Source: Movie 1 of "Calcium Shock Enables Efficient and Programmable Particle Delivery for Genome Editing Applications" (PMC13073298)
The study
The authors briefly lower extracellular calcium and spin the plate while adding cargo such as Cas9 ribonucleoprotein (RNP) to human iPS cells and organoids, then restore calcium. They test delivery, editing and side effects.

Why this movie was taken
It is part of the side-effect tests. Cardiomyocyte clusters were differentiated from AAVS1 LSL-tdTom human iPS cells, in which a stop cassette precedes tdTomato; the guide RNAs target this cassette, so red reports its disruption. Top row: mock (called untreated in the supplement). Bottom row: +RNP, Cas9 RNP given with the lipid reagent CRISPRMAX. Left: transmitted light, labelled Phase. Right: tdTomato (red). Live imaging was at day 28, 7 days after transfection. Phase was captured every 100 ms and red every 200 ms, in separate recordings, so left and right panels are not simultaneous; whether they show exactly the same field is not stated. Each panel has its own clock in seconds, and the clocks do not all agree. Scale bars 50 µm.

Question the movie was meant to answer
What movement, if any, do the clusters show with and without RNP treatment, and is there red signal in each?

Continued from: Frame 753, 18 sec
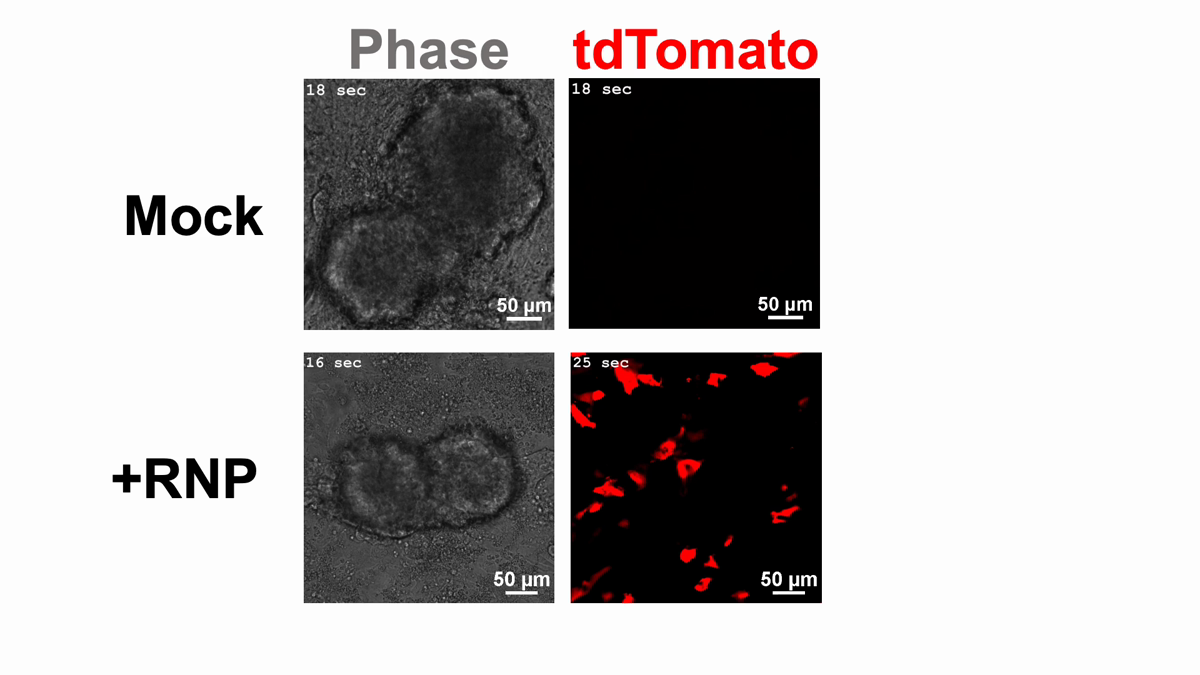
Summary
Human iPS-derived cardiomyocyte clusters turn spontaneous membrane depolarization into movement: calcium entry triggers further release, myosin shortens the cells, and calcium clearance lets the tissue recoil. Those steps are known from other work; this movie shows only displacement. Both paired clusters beat throughout their recordings. Mock contracted seven times in about 18 s, at onsets 2.5 to 2.7 s apart (about 23 a minute), with its rims drawn inward and its neck displaced, by 2 to 4 µm. The +RNP cluster contracted eight times in about 16 s, at onsets 1.9 to 2.4 s apart (about 28 a minute), its opposite ends converging by about 3 µm each. Every contraction lasted about half a second and was followed by return to the same shape, and the lobes of each cluster moved together. Scattered cells in the +RNP field expressed tdTomato at steady brightness to about 25 s, as expected of a lasting reporter of stop-cassette disruption. Those near the cluster's ends moved inward and back eleven times (the last still under way near 25 s), about every 2.3 s, while distant ones stayed still. Mock showed no detectable tdTomato to 18 s.

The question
The movie answers it for these two clusters. Both beat rhythmically and relax fully between beats, so RNP delivery a week earlier did not abolish pacing, coupling or contraction. tdTomato is present in scattered +RNP cells and undetectable in mock. Some edited cells move in a beat-like rhythm. Their positions and directions match the +RNP cluster's ends in transmitted light, so the two recordings probably show the same field. The movie does not show that the edited cells are cardiomyocytes, or that rate and force equal mock's, because there is one cluster per condition and displacement is not force.

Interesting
1. The moving tdTomato cells shift almost as intact bodies, with only small shape changes. They may be cardiomyocytes shortening with their neighbours, or non-muscle cells attached to beating tissue. I am confident of the movement, not of the identity. Simultaneous calcium and tdTomato imaging, then troponin T and vimentin staining of the same field, would separate these.

2. The +RNP cluster's interval lengthens from about 1.9 to 2.2 to 2.4 s, while mock stays near 2.6 s. Cooling, light exposure or ordinary pacemaker variation could explain it. The separate tdTomato recording shows no such trend at about 2.3 s. I am moderately sure of the lengthening and unsure of its cause. Minutes of temperature-controlled recording across many mock and treated clusters would test it.

3. Edited cells differ in brightness, and two near the middle of the field have dark centres. Dim cells could be out of focus, recently edited or weakly expressing; dark centres could be nuclei excluding tdTomato, or vacuoles. I am moderately sure of the pattern and unsure of the meaning. Nuclear dye with z-stacks, and sorting bright and dim cells for allele sequencing, would separate these.

